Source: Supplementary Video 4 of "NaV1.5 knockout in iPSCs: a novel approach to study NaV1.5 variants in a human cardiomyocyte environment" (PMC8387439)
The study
The authors use CRISPR/Cas9 to knock out the cardiac sodium channel NaV1.5 (gene SCN5A) in human induced pluripotent stem cells, differentiate these into cardiomyocytes, and characterise their electrical activity and calcium handling.

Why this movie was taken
It is part of the optical mapping of whole cell monolayers. Two monolayers are shown side by side, labelled in the frames Control (left) and NaV1.5 KO (right); the written legend gives the opposite sides, so the in-frame labels are followed here. Cells are loaded with the calcium dye Rhod-2-AM, whose fluorescence rises with intracellular calcium. Colour shows normalised fluorescence, from 0 (dark blue) to 60000 (red). Monolayers are paced at 1 Hz by electrodes at the lower edge of the preparation, at 37 °C. Recording was at 500 frames/s; the printed clock runs from 0 to 922 ms, about 4 ms per movie frame. Scale bars 1 mm.

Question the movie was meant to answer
How does the calcium signal change over space and time in each paced monolayer, and does it differ between control and knockout?

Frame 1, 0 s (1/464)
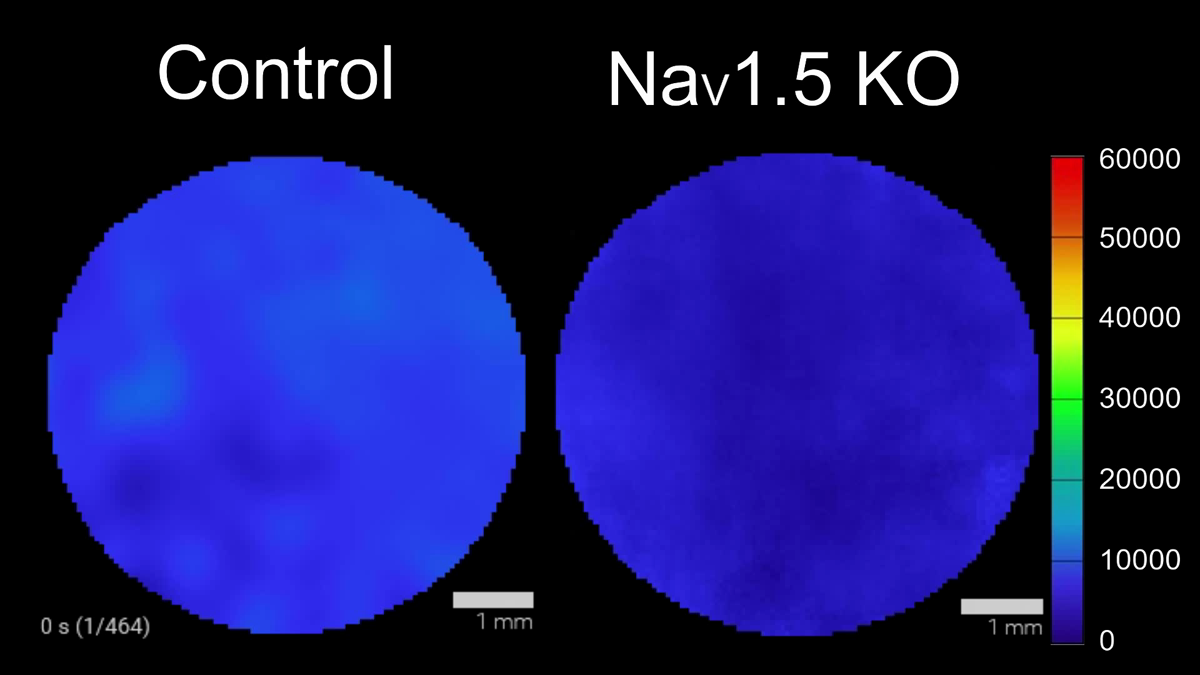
Each disc is a sheet of human iPSC-derived cardiomyocytes, joined electrically, probably through gap junctions, so that excitation can pass from cell to cell. In a normal working cardiomyocyte, depolarisation opens NaV1.5, and the fast sodium current drives the upstroke and supplies the current that excites the next cell. L-type calcium channels then open, their calcium triggers ryanodine receptors to release more from the sarcoplasmic reticulum, and SERCA and the sodium-calcium exchanger clear it. Rhod-2 reports this late step, so the calcium front follows the electrical wave indirectly. Pacing from the lower edge asks whether cells lacking NaV1.5 can still conduct, perhaps on calcium current alone, and how much slower the front travels.

Both sheets are now at rest, in diastole: Rhod-2 is near the bottom of its scale everywhere, with no front at the paced edge. The control sits somewhat higher and patchier, roughly 5,000–12,000, against mostly below 6,000 in the knockout. That could reflect incomplete calcium removal after an earlier beat, but uneven dye loading, cell density or normalisation would look the same, so this single frame does not show that resting calcium differs between the genotypes.

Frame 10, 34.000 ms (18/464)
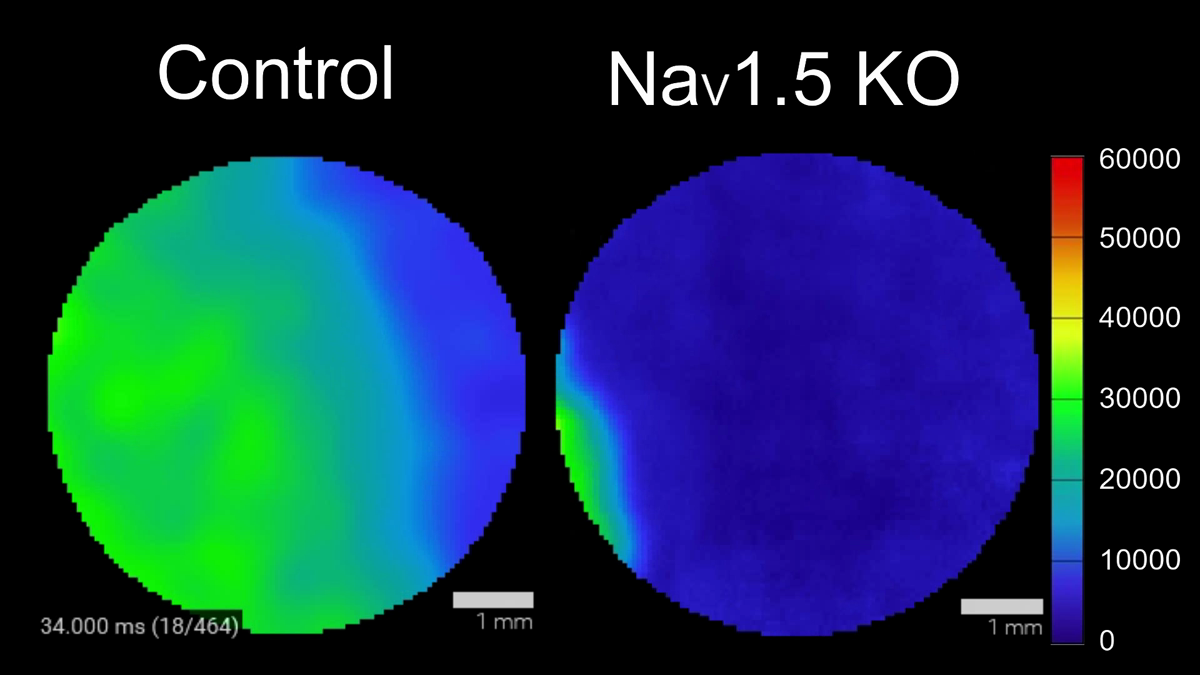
Both sheets are now firing, but excitation spreads much more slowly without NaV1.5. Rhod-2 starts to rise at the edge of each sheet within the first 10 ms or so, so the knockout is not late to start; it is slow to recruit its neighbours. By 34 ms the control front has passed about 70% of the sheet, at roughly 14 cm/s, while the knockout front has gone less than 1 mm, at about 3 cm/s.

The knockout cells behind their front still reach about 30,000, like the control's, so calcium entry and release work once a cell is excited. Probably L-type calcium current, perhaps with residual sodium channels, supplies a weaker depolarising current that charges each neighbour more slowly. Poorer gap-junction coupling or cell density could also contribute. The knockout's steep, narrow front fits slow travel: calcium rises within cells before the wave moves far.

Both waves enter from the side rather than the stated lower paced edge, so the view may be rotated.

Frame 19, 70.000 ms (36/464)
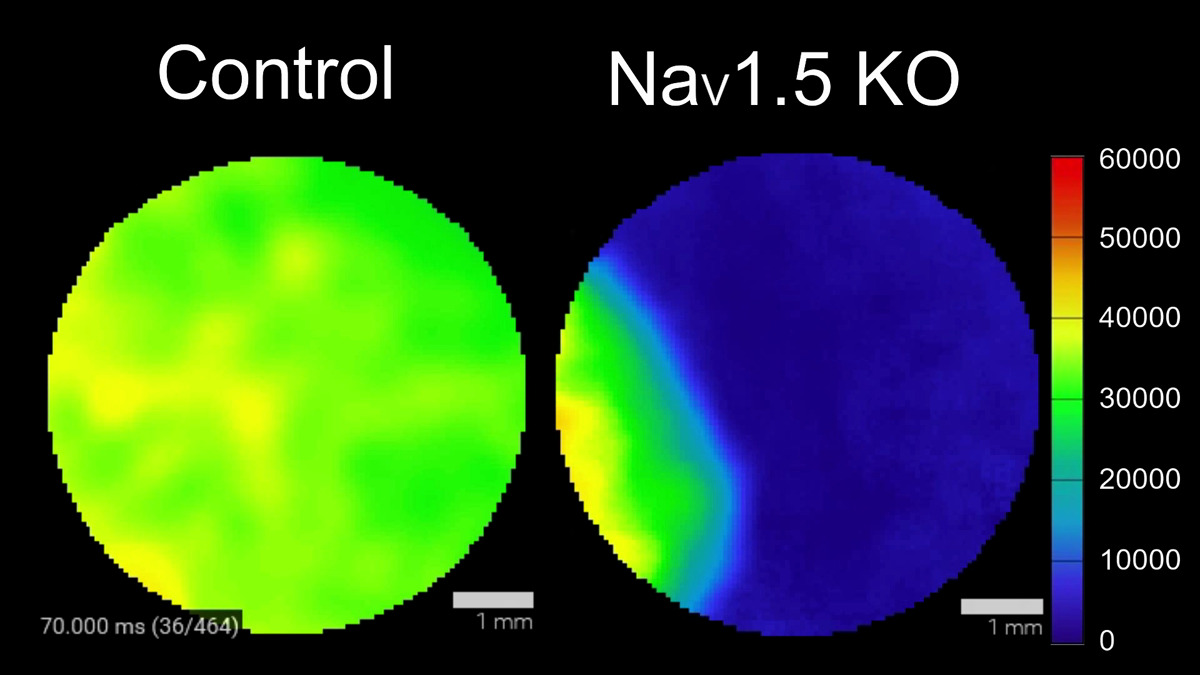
The control sheet has finished recruiting its cells and is now filling with calcium together, while the knockout is still passing excitation from neighbour to neighbour. Rhod-2 had risen at the control's far edge by about 46 ms, and it has since climbed to roughly 30,000–40,000 throughout. Conduction across the sheet is therefore quick relative to each cell's calcium rise, probably because sarcoplasmic reticulum release still outpaces removal.

The knockout front has advanced only about another 1.2–1.5 mm in 36 ms, a steady 3–4 cm/s, with most of the sheet still at diastolic calcium. Its unbroken, steady advance indicates regenerative excitation rather than passive spread from the electrode, so some other inward current must sustain it, most likely L-type calcium current.

Knockout cells at the entry edge now reach about 33,000–40,000, matching the control's early cells. This supports intact calcium release, although normalised Rhod-2 cannot show that their absolute calcium is the same.

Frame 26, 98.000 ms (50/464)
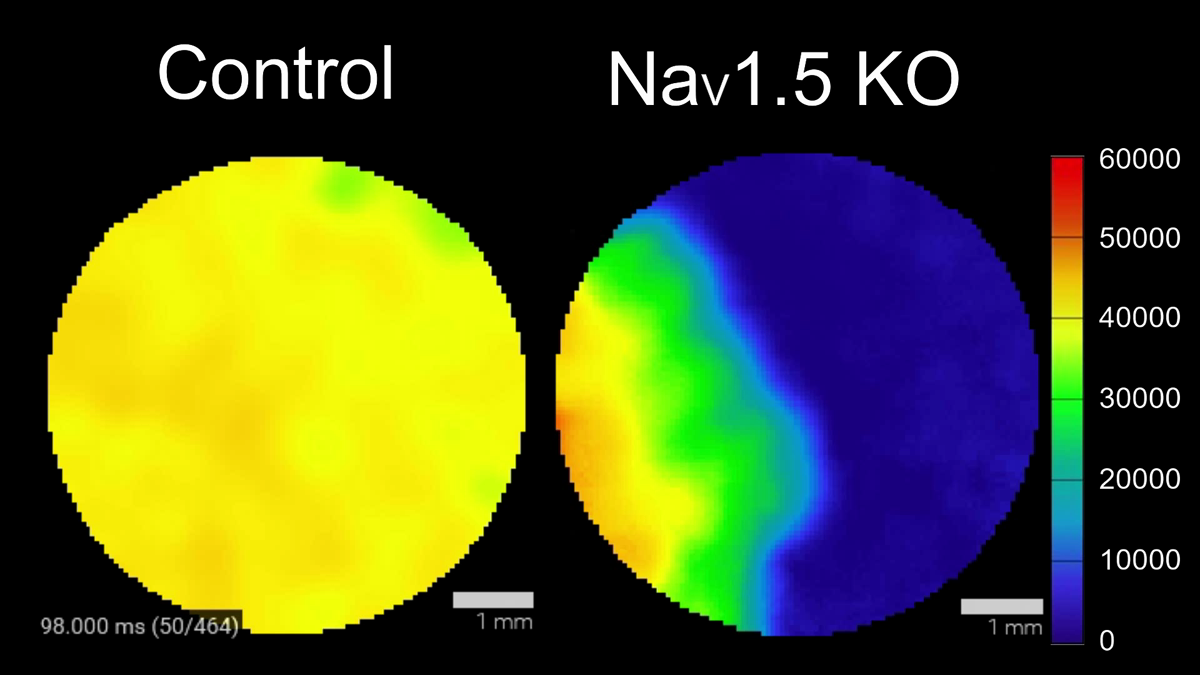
The control cells are leaving the fast phase of their calcium rise together, while the knockout sheet is still recruiting cells at its slow, steady pace. Control Rhod-2 is about 40,000–43,000 almost everywhere, and only small patches on the far side, which fired last, still lag. After climbing steeply to about 90 ms it has just begun to slow, probably because sarcoplasmic reticulum release is waning and SERCA and sodium-calcium exchange increasingly offset it.

The knockout front has gained about another 1 mm in 28 ms, again 3–4 cm/s, without blocking or fading even at its leading bulge, now past mid-sheet. That strengthens the case for regenerative conduction. The front has become more uneven, however, with a notch beside the bulge where it travels at only about 2 cm/s. Local differences in coupling, cell density or alignment may matter more when the depolarising current is weak, though this is a guess.

Knockout cells at the entry edge reach about 42,000–45,000 while those ahead remain diastolic, so the sheet's calcium transients are strongly out of step.

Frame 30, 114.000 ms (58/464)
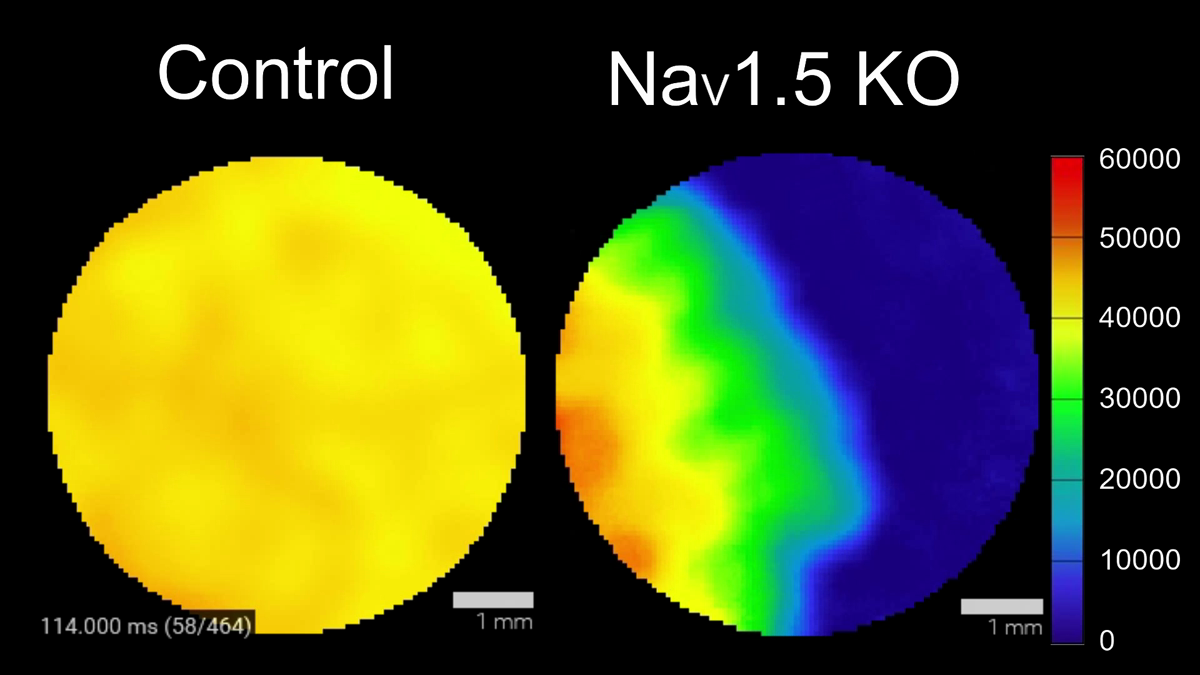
The control cells, including the late-firing patches that have now caught up, have passed from a fast to a slow rise in calcium. Rhod-2 sits at about 40,000–45,000 throughout and gains only about 100 units per millisecond, so release now only slightly exceeds removal.

The knockout is still recruiting. Its leading bulge advanced about 0.7 mm in 16 ms, about 4 cm/s, and is now roughly two thirds of the way across. The long flank on its upper side is nearly as fast, at 3.6 cm/s, while the notch side manages only about 2.6 cm/s. In a uniform sheet, a protruding front should slow because few active cells must charge many resting ones, and the notch should fill in. Instead the notch has deepened, which strengthens the earlier guess of locally poorer coupling, alignment or excitability there. The scalloped contour behind the front suggests that calcium also climbs at different rates from patch to patch.

Knockout cells at the entry edge are still rising, near 44,000–49,000. Those ahead have settled from about 4,000 at the start to below 1,000, perhaps the tail of calcium removal after the previous beat, though baseline drift would look the same.

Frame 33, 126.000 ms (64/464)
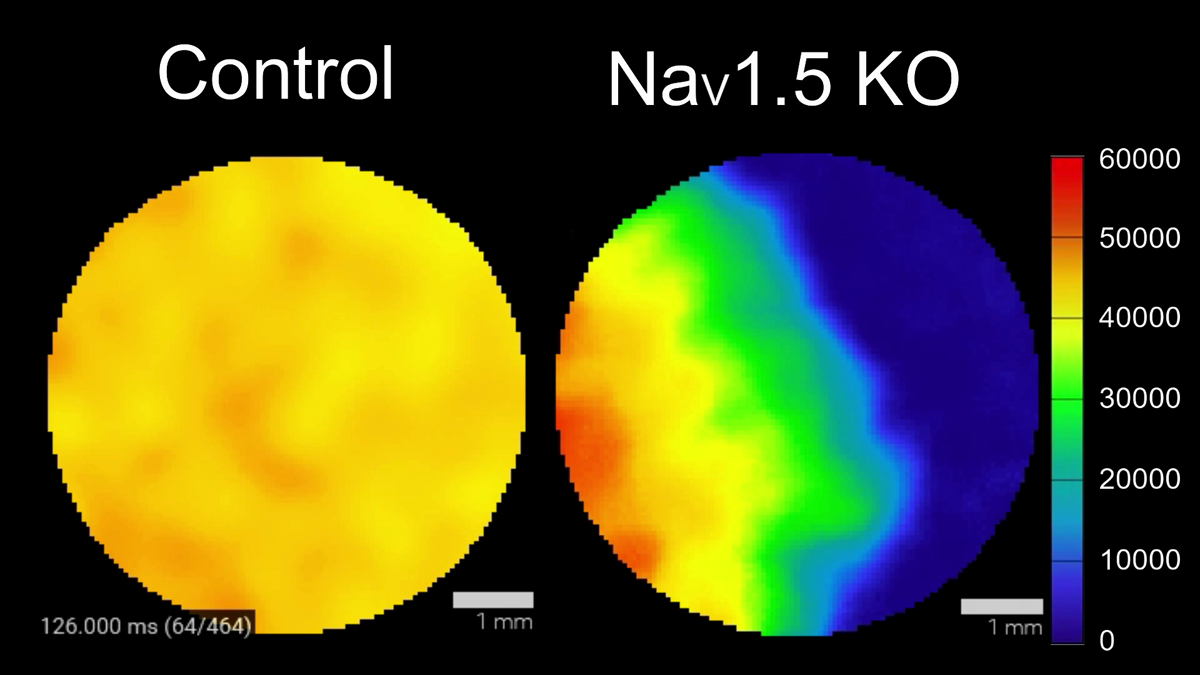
The knockout sheet is still recruiting cells at its slow pace, and its leading bulge has stopped outrunning the notch beside it. The tip advanced about 0.5 mm in 12 ms, again near 4 cm/s, while the flanks on both sides managed about 3.2–3.4 cm/s. The notch side has sped up since the last note, and the notch is less sharp, so excitation is probably now spreading sideways from active cells into the lagging ones as well as forward. That is what current loading at a curved front would favour; a locally faster path remains possible, since the tip still leads.

Knockout cells at the entry edge now reach about 46,000–51,000 and are still rising, roughly 100 ms after they fired. Control cells, at about 42,000–47,000, are also still creeping upward; their slightly higher patches shift from moment to moment, so they are probably noise rather than local release. Neither sheet has peaked, and normalisation makes the knockout's slightly greater height hard to interpret.

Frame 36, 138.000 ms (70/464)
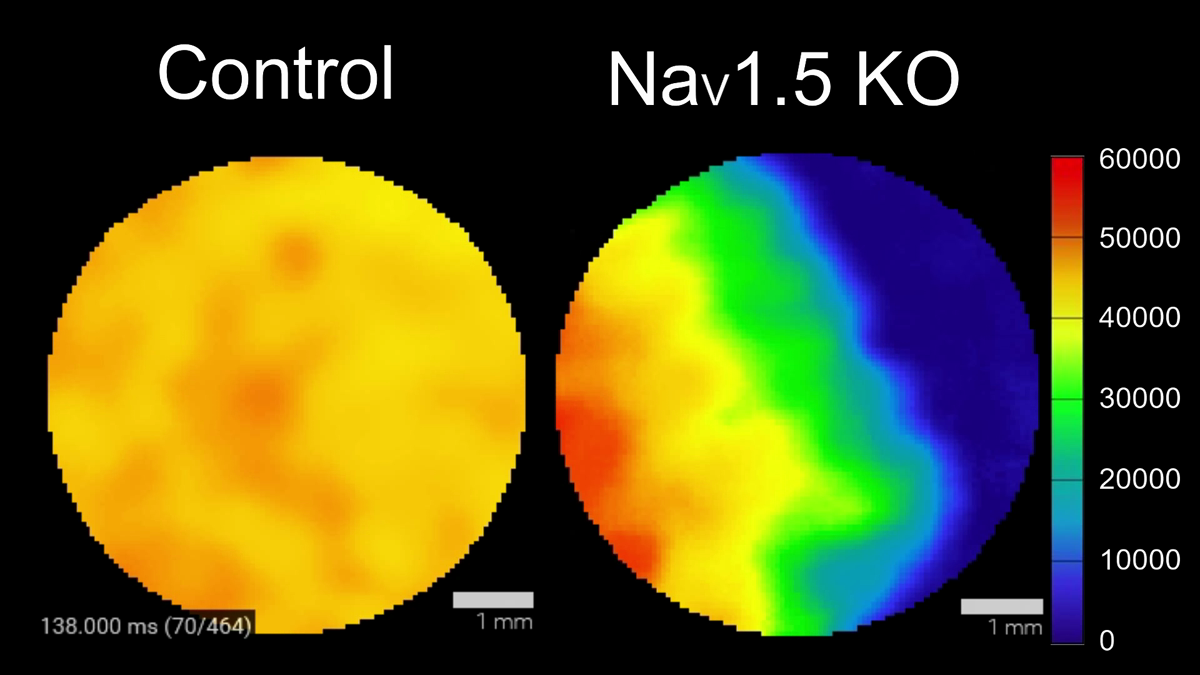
The knockout notch is now being filled. Cells on that side were recruited at about 4.3 cm/s, faster than the bulge at 3.9 cm/s or the opposite flank at about 3.1 cm/s. The bulge keeps its head start over the slower flank but is losing it over the notch, which fits sideways current from active cells helping those laggards.

The notch now shows its history behind the front. Cells beyond it have risen together to about 15,000–20,000, while the steep step to the roughly 40,000 cells on its entry side has moved only about 0.2 mm. A step that hardly moves suggests that excitation was delayed crossing there, and that the cells beyond were then recruited almost together, partly from the bulge. Weak coupling or a local tissue discontinuity could cause this; slower calcium release is an alternative.

The knockout's earliest cells are still climbing, to about 49,000–52,000. The control is still creeping up, to about 43,000–48,000, with no new wave among its shifting patches.

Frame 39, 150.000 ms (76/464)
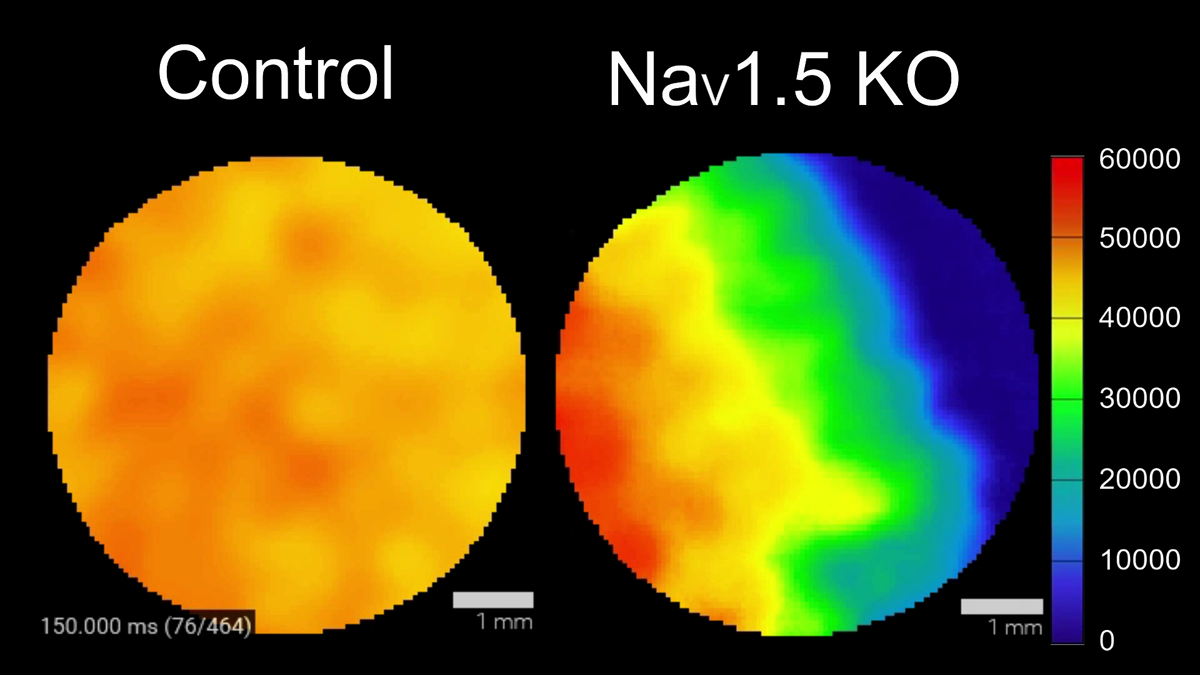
The knockout wave is starting to reach its far boundary: cells beyond the old notch are now active out to the rim, and the bulge tip has only about 0.5 mm left to go. The front again gained roughly 0.4–0.6 mm in 12 ms, or 3–5 cm/s. It was fastest beyond the old notch, as expected when resting cells draw current from active neighbours on more than one side. Cells on the opposite far flank are still diastolic, about 100 ms after the control finished recruiting.

The cells beyond the notch have climbed to about 20,000–25,000, yet the step separating them from the entry side remains in place. They lag the bulge's cells by about 25 ms at the start of the rise but by nearly 40 ms at mid-scale, so they fired later and are also filling more slowly than the bulge.

Control Rhod-2 has crept up across the sheet to about 45,000–49,000, so calcium supply to the cytosol probably still slightly exceeds removal. The knockout's earliest cells are also still rising, to about 50,000–54,000.

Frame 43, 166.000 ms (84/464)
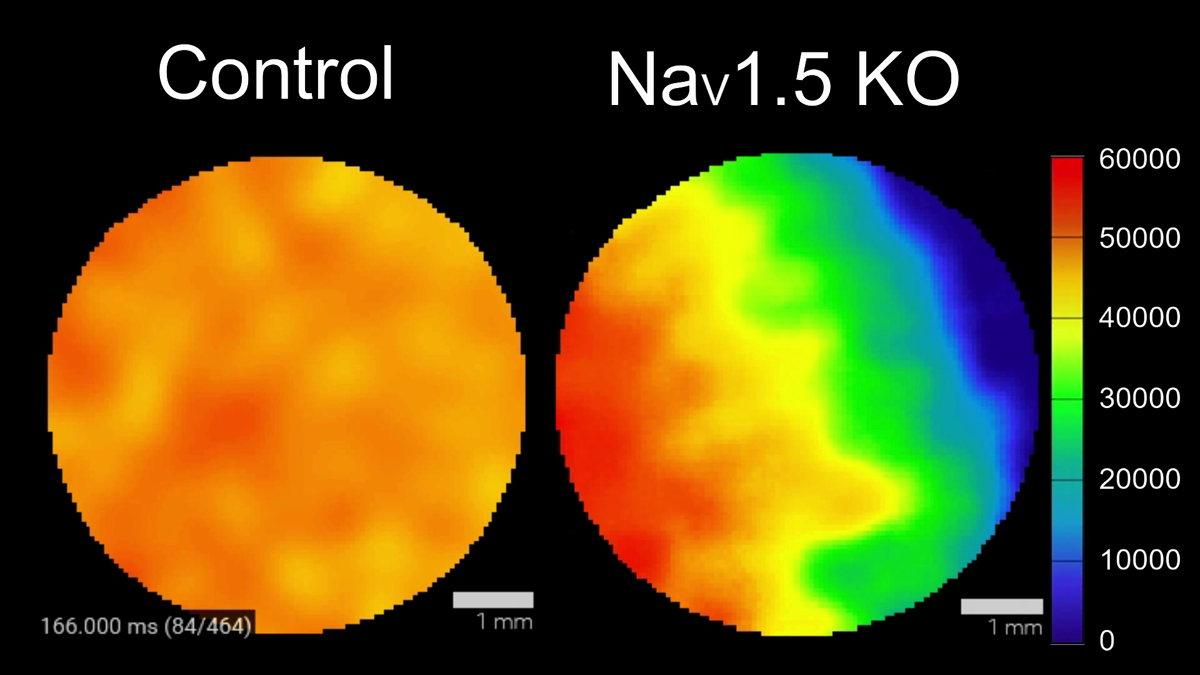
The knockout wave is now almost done with its leading bulge: it has come within about 0.3 mm of the rim, and what remains diastolic is a crescent on the far flank and a thin sliver of rim ahead of the bulge. The flank front gained about 0.6–0.7 mm in 16 ms, or 3–4 cm/s, so recruitment has not faded after more than 150 ms, although the bulge slowed to near 2 cm/s in its last stretch. The control had crossed a sheet of similar size by about 46 ms.

Behind the front, the calcium rise is patchier than the recruitment itself. One pocket on the upper side stays several thousand units below its neighbours as both climb, although the front beyond it is fairly smooth. Local differences in calcium release, or in dye and normalisation, would explain this better than late excitation. The cells beyond the old notch have risen to about 27,000–31,000, with their step still in place.

All the entry-edge knockout cells now exceed 52,000. The control has crept to about 46,000–50,000, still without visible decay.

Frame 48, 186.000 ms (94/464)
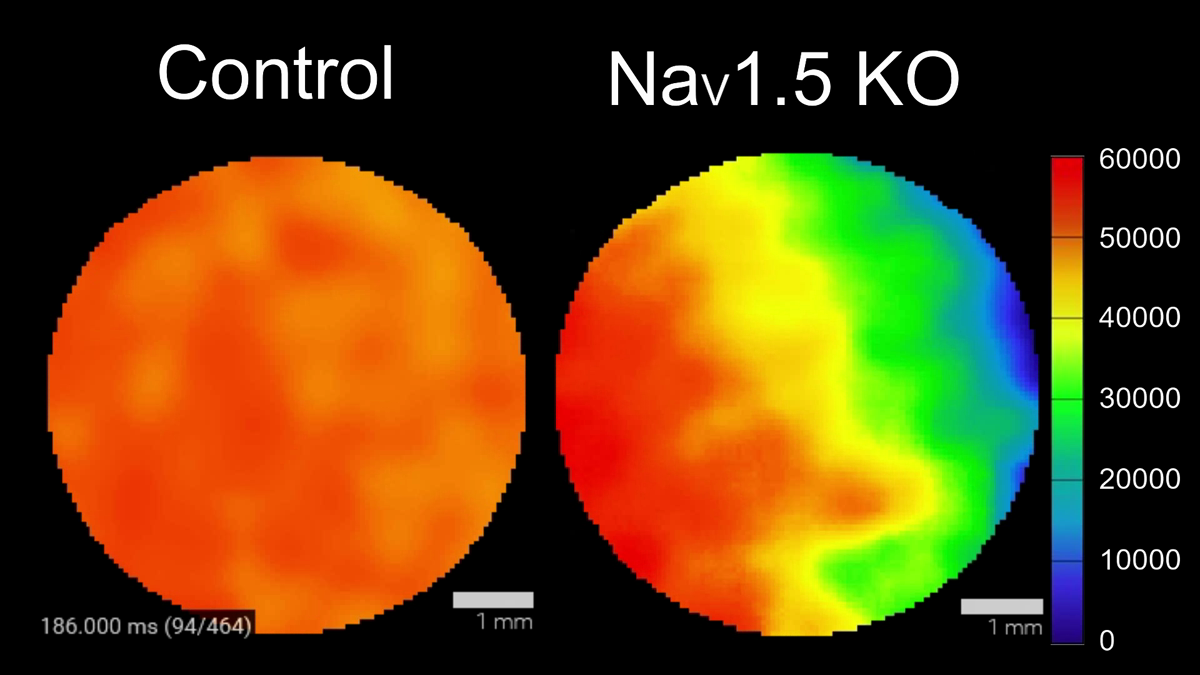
The knockout is recruiting its last cells: only a thin sliver at the far rim is still diastolic, shrinking from both ends as active neighbours close in, and a small rim pocket ahead of the old bulge has only just begun to rise. The front gained about 0.6 mm on the far flank in 20 ms, still roughly 3 cm/s. Excitation has therefore needed nearly 180 ms to cross the sheet without failing, as expected of slow but regenerative conduction.

The lagging pocket on the upper side has now almost caught up with its neighbours near 40,000. That favours a delayed or slower calcium rise there over a lasting difference in dye. The cells beyond the old notch have reached about 33,000–39,000, with the step still in place but shallower as the cells ahead of them slow.

Control Rhod-2 has climbed to about 49,000–52,000, and the knockout's earliest cells to about 54,000–57,000. Neither has begun to decay, so both still admit or release calcium at least as fast as they remove it.

